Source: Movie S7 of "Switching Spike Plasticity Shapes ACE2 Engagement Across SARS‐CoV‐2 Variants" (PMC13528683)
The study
The authors compare purified spike trimers from the ancestral Wuhan-1 virus and nine variants, using high-speed atomic force microscopy (AFM) to film their motion and force spectroscopy to measure binding to the ACE2 receptor.

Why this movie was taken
It is one of twelve raw recordings, apparently one per spike preparation. If they follow the paper's usual order, this is Delta, but no label confirms it. The spike is a recombinant ectodomain locked in the prefusion form, without virus or cells, adsorbed on mica in buffer at room temperature. The trimers analysed lie with their three receptor-binding domains (RBDs) against the mica and the stalk facing up. There is no fluorescence: the brown-to-yellow scale is the AFM image. Coloured dots and lines are manual tracking marks; red, green and cyan probably mark the RBD tips farthest from the centre, and dark blue the spike centre. Single panel, 80 × 80 nm (0.8 nm per pixel), about 160 ms per frame, so 202 frames last about 32 s. The scale bar is unlabelled.

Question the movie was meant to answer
How do the three RBDs move relative to the spike centre, and how far do they extend?

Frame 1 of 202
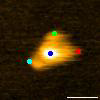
The system is a single SARS-CoV-2 spike ectodomain, probably Delta: three copies of one protein, each with an S1 part carrying a receptor-binding domain (RBD) on a flexible hinge, around a shared S2 core that continues into the stalk. Other structural work shows that an RBD hides its ACE2-binding surface when down and exposes it when up, so hinge mobility influences receptor capture. The prefusion lock should restrain S2 from refolding while leaving the RBDs free to move. Here the trimer lies inverted on mica, and the experiment follows how far each RBD swings from the centre without receptor present.

The trimer starts splayed and asymmetric. Its tallest point is the centre, as expected if the stalk faces the probe, and three lower lobes spread onto the mica. By the tracking marks, the longest arm reaches about 22 nm and the other two about 16 and 18 nm. The shorter two end in compact lobes, whereas the longest is smeared along the scan lines, probably because it is moving or loosely attached. In earlier high-speed AFM, fully opened RBDs of the Wuhan-1 spike extended 10–20 nm on mica, well beyond open RBDs in cryo-EM models (PMC9789309), so these arms are probably opened RBDs, though probe broadening inflates them and neighbouring N-terminal domains may contribute. One frame cannot separate motion from a fixed, surface-flattened pose.

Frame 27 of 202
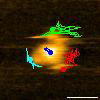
The three arms move separately around the core, so frame 1 caught a moving pose rather than a fixed, flattened one. Over about 4 s, the arm that began shortest (16 nm) proves the most mobile: it reaches about 25 nm within half a second, swings some 50° sideways toward the originally longest arm, and by about 3–4 s its streaked outline extends 29–30 nm, before it swings back to about 18 nm. Its compact end in frame 1 therefore did not mean it was anchored. The originally longest arm retracts from about 22 to 17 nm and swings around the centre, while the third mostly stays near its starting place, perhaps held more firmly by mica. All three now extend about 17–18 nm.

Thermal motion at the RBD hinges, with loosening of neighbouring S1 domains, probably drives this without ACE2. The core shifts about 5 nm and comes back, so some motion may be whole-trimer rocking or stalk tilting. The widest sweep runs along the scan lines, so probe drag may exaggerate it.

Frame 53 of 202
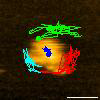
The trimer keeps its core nearly in place while its arms flex in and out, and one arm is now seen swinging in both directions. The most mobile arm, which earlier swept toward the originally longest one, now swings the other way. In under a second it becomes a distinct lobe about 21 nm from the centre, on the third arm's side, flips back for a single scan at about 26 nm, then returns to that side and stays there for about 1.2 s before ending about 13 nm out in a rounder trimer. Such reversible excursions fit a flexible S1 hinge better than unfolding or S1 loss, and the stay suggests a temporary mica contact.

The third arm also swings about 80° around the core in roughly 0.8 s, staying near 19 nm, so I was wrong that mica might hold it firmly. The originally longest arm's track reaches into the same area, so overlapping lobes may confuse arm identity there.

The core wanders only a few nanometres, so whole-trimer rocking cannot explain these large swings alone. Thermal hinge motion is the likely driver, though probe drag could still widen sweeps along the scan lines. A faint separate object flickers at the field's edge beyond the third arm, without touching the trimer.

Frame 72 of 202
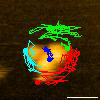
The trimer opens from a rounded pose into a clear three-armed shape, and over about 3 s all three arms drift the same way around the core. By the tracking marks, the steady part of this drift is about 70° for the originally longest arm, 60° for the most mobile and 35° for the third. The slow drifts run together while the jumps between successive scans hardly do. This suggests that the whole spike pivots slowly on mica while each arm jitters on its own, probably at its S1 hinge. My earlier focus on rocking overlooked such rotation, which could account for part of the swings.

Reach also varies independently: the most mobile arm goes from about 13 to 20 nm and back to 16, the third dips below 14 and extends briefly to about 22 nm, and the longest varies between about 15 and 23 nm, ending in a lobe streaked along the scan lines, so loosely held. The core rises within half a second, then falls, and shifts about 5 nm toward that arm. This fits stalk tilting, though varying probe force could contribute. The faint object at the field's edge is present in most scans and shifts about 3 nm the same way, so part of the core's shift may be stage drift.

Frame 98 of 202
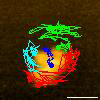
The trimer keeps pivoting the same way on mica for about another 2.5 s, after which the arms lose step. By the tracking marks, the originally longest arm advances around the core by about 50° and the third by about 25°, while the most mobile, largely hidden under another track, advances by roughly 20–30°. In the next 1.5 s the most mobile arm clearly swings back past its starting angle, nearer the third arm. The other two turn back by no more than about 15° on average, less than the longest arm's jumps between scans. A slowly pivoting, loosely adhered spike with independent bending in S1 fits this better than a trimer rocking back as a unit.

The longest arm's lobe disappears into the body around 1.1–1.4 s as the core brightens, then reappears farther round the core, extends to about 23 nm and shortens to 19. It may have tucked under the core and lifted it, though moving too fast for the probe is possible. The others end near 16 nm.

The core shifts another 5 nm in the same direction, so the trimer is probably sliding as well as tilting, unless the stage drifts.

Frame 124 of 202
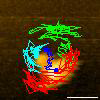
The trimer stays splayed and mobile for about 3.5 s, then its core lurches sideways while one arm stays put. The originally longest arm reaches out to about 25 nm in the first 1.5 s, at one point as a faint streak almost detached from the body, and flips repeatedly between positions up to about 60° apart around the core, often from one scan to the next. The third arm's track makes a one-scan excursion of roughly 50° toward the most mobile arm and returns, while the most mobile arm's lobe fades from its former place and its track turns around the core. These unsynchronised moves support S1 hinge bending over simple whole-spike rotation.

In the last 0.6 s the core jumps about 5–6 nm, within a single scan interval, opening a gap beside the third arm's compact lobe. That arm's reach rises to about 19–20 nm, so part of this "extension" is probably core movement. A raised stalk tilting over surface-held arms would explain this better than the sliding I favoured. In the scan just before, a bright streak runs across the whole field through the trimer, and the jump follows the scan lines, so a probe disturbance probably helped to trigger it.

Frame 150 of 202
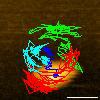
The trimer resettles: the third arm lets go of its old place and follows the core, after which the spike holds a more compact pose. Within about 0.6 s the gap left by the lurch closes as that arm's lobe rejoins the body. The core has meanwhile moved another 4–5 nm on, away from that arm, and then stays within a few nanometres for over 3 s without springing back. I favoured stalk tilting over held arms, but this non-returning shift better fits a sliding step: a weakly bound arm probably lagged, then detached and caught up.

The most mobile arm briefly shows as a pointed projection about 17 nm from the core, then its track hovers near 15–17 nm. The third arm shortens from about 20 to 14–15 nm, partly because it caught up rather than through RBD closing. The originally longest arm's track fills in on the opposite side from the most mobile arm. Overlapping lobes still leave arm identities uncertain. The outline changes from scan to scan only slightly less than before the lurch, so the arms keep moving in this compact pose and there is little sign that new mica contacts restrain the S1 hinges.

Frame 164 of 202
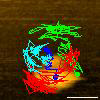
The trimer leaves its compact pose and opens two arms in turn, while its core stays within about 1–2 nm. Little changes for the first 1.1 s or so. The most mobile arm then swings into a new place on its side of the core and forms a pointed lobe, with its track at about 16 nm and soon about 18 nm. It stays there for the remaining 0.8 s, perhaps held by a fresh mica contact. Only in the final scan does the third arm push out, as a separate rounded lobe whose outline goes from about 10 to 16 nm within 160 ms. One scan cannot show whether this lobe is a new pose or a passing excursion.

With the core this steady and the arms opening at different times, bending within S1, probably at the RBD hinges, explains the change better than sliding or stalk tilting. The compact phase was therefore a pause, not lasting immobilisation. The core's failure to spring back further supports a sliding step earlier. Overlapping tracks hide what the originally longest arm is doing.

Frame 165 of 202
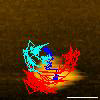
The trimer keeps one arm open over this single frame interval of about 160 ms while the other largely recedes, with its core in place. The most mobile arm's whole track disappears at once, old path included, so this is the end of a tracking mark rather than loss or closing of an RBD: its pointed lobe still projects about 20 nm from the same side of the core.

That lobe's outer edge now breaks into offset streaks along the scan lines. The arm's tip may be shifting between successive probe passes, making it hard to mark, though probe drag or unstable feedback would look similar. This slightly weakens my suggestion that a fresh mica contact holds the arm, unless it is gripped nearer its base. The third arm's rounded lobe loses about half its height signal and its outline falls back from about 16 to 10 nm, so it had stood out clearly for only one scan: a fast retraction, or a pose the probe caught once. From here, the most mobile arm's reach can be judged only from the protein's outline.

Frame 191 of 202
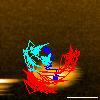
The trimer keeps flexing around a nearly fixed core: two arms pull in and reopen, but not in step. By about 0.7 s, the most mobile arm's pointed lobe has rounded off to about 15 nm while the third arm's lobe stands out, about 14 nm from the core, for a single scan. The third arm then falls back to about 10 nm and reappears only in isolated scans at around 2.7–3.5 s before receding again. Meanwhile, the most mobile arm's outline recovers from about 14–16 nm to 20–21 nm. Its retraction and reopening argue against my suggestion that a fresh mica contact held it firmly. The third arm's poses last only about one scan, 160–300 ms, so its motion is probably faster than the imaging can follow.

With the core within about 1–2 nm, reversible bending within S1, probably at the RBD hinges, explains this better than sliding, although changing probe force could also alter these outlines.

In this last scan a tall, streaked object flashes at the field's edge beyond the originally longest arm, on the side where a fainter object sat earlier in the recording. It is probably loose, moving material, perhaps another spike or a protein fragment. It is unlikely to have been shed by this trimer, and there is no clear contact yet.

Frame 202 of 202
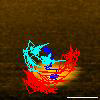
The trimer ends the recording still flexing, with no arm settling into a fixed pose. The most mobile arm's outline alternates between a pointed and a blunter shape. About 1.1 s in, it swells for a single scan into a large lobe, turned away from the third arm and reaching roughly 21–24 nm, and is narrow again in the next. Fast S1 hinge swinging could explain this, but so could probe force or passing material, and loose material does streak across the field's edge in that next scan.

The third arm's lobe brightens and fades repeatedly. Its track jumps about 70° toward the most mobile arm, at about 17 nm, one scan before the end and is back near its old place in the last. Protein already bulged there earlier, so this may be a brief swing or a change in which bulge was marked. The core shifts only 2–3 nm.

The first edge object is gone by the next scan, and the later one likewise lasts one scan, supporting loose material rather than a bound neighbour. The trimer still has a tall core and outlying lobes after 32 s, which suggests reversible flexing without gross S1 loss, although accumulated tracks hide much of the body, and mica and probe forces leave the free-solution reach uncertain.

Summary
A spike trimer carries three RBDs on flexible S1 hinges around an S2 core. Hinge motion influences when the ACE2-binding surfaces are exposed. This single trimer, inverted on mica without receptor, flexed throughout the 32 s. It began splayed, and its most mobile arm reached about 25 nm within half a second and 29–30 nm by 3–4 s before returning. From 4 to 8 s the arms swung separately while the core wandered only a few nanometres. From about 8 to 14 s all three drifted the same way around the core, suggesting that the spike pivots slowly on mica beneath faster, independent bending; afterwards only the most mobile arm clearly swung back. Near 19.5 s, just after a streak crossed the whole scan, the core jumped 5–6 nm in one scan, leaving the third arm behind; that arm then caught up, probably in a sliding step. The trimer stayed compact for several seconds, then reopened one arm from about 25 s, with the third arm standing out in isolated scans, over a nearly fixed core. There was no sign of gross S1 loss, and no arm settled into a fixed pose.

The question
Partly. The arms extend and retract reversibly, and they swing sideways by tens of degrees, often out of step. While marks could be followed, reach ranged from about 12 to 30 nm for the most mobile arm, 14 to 26 nm for the originally longest, and 12 to 22 nm for the third. In the first 8 s the median reach was 17–20 nm and the mean turn between scans 10–17°. Earlier work on Wuhan-1 spikes, without noticeable probe dragging, reported 10–20 nm and 19–24° per 154 ms (PMC9789309). Frames 1–53 and 98–121 show separate motion best, and frames 150–191 show bending over a steady core. Frames 53–90 reveal shared rotation, and frames 121–124 an "extension" partly made by core movement. RBDs cannot be separated from neighbouring S1 domains, tracks overlap, one mark ends at frame 165, and probe broadening or drag may inflate reach. The opening seconds of Movies S1 and S6 show similar reach (per-arm medians 16–24 nm, maxima 28–32 nm), while Movie S12 stays near 14–16 nm. Long reach is therefore not special to this recording, and one molecule each cannot identify Delta-specific behaviour.

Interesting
First, all arms drifted the same way around the core (8–14 s): their slow angles were correlated at about 0.7–0.8, but their scan-to-scan jumps hardly at all. This could be whole-spike pivoting or coupling between protomers. I am fairly confident of pivoting and see no good evidence for fast coupling. Subtracting the mean rotation and testing the remaining correlations, on stalk-anchored spikes, would separate them.

Second, reach of 24–30 nm far exceeds the RBD–core distance of open spikes in cryo-EM (about 5 nm between centres, PMC9789309), even allowing for measuring to the tip. S1 may open beyond simple RBD lifting, taking the N-terminal domain with it. Confidence is low to moderate. Disulfide-locked RBDs, domain-specific Fab labels and repeated imaging at lower force and different scan angles would test this.

Third, the third arm lagged during the lurch and then rejoined, and the core ended roughly 18 nm from its start. Weak contacts may detach one arm at a time, letting the trimer creep; multivalent receptor contacts might behave similarly, but that is a guess. A probe disturbance may have set off the lurch. A faint object at the field's edge moved about 4 nm the same way between 5 and 12 s, while the core moved about 8 nm, so drift may explain part of the net shift; the object was cut off by the edge, so this is rough. Fixed reference particles, varied salt and ACE2-coated surfaces would test it.

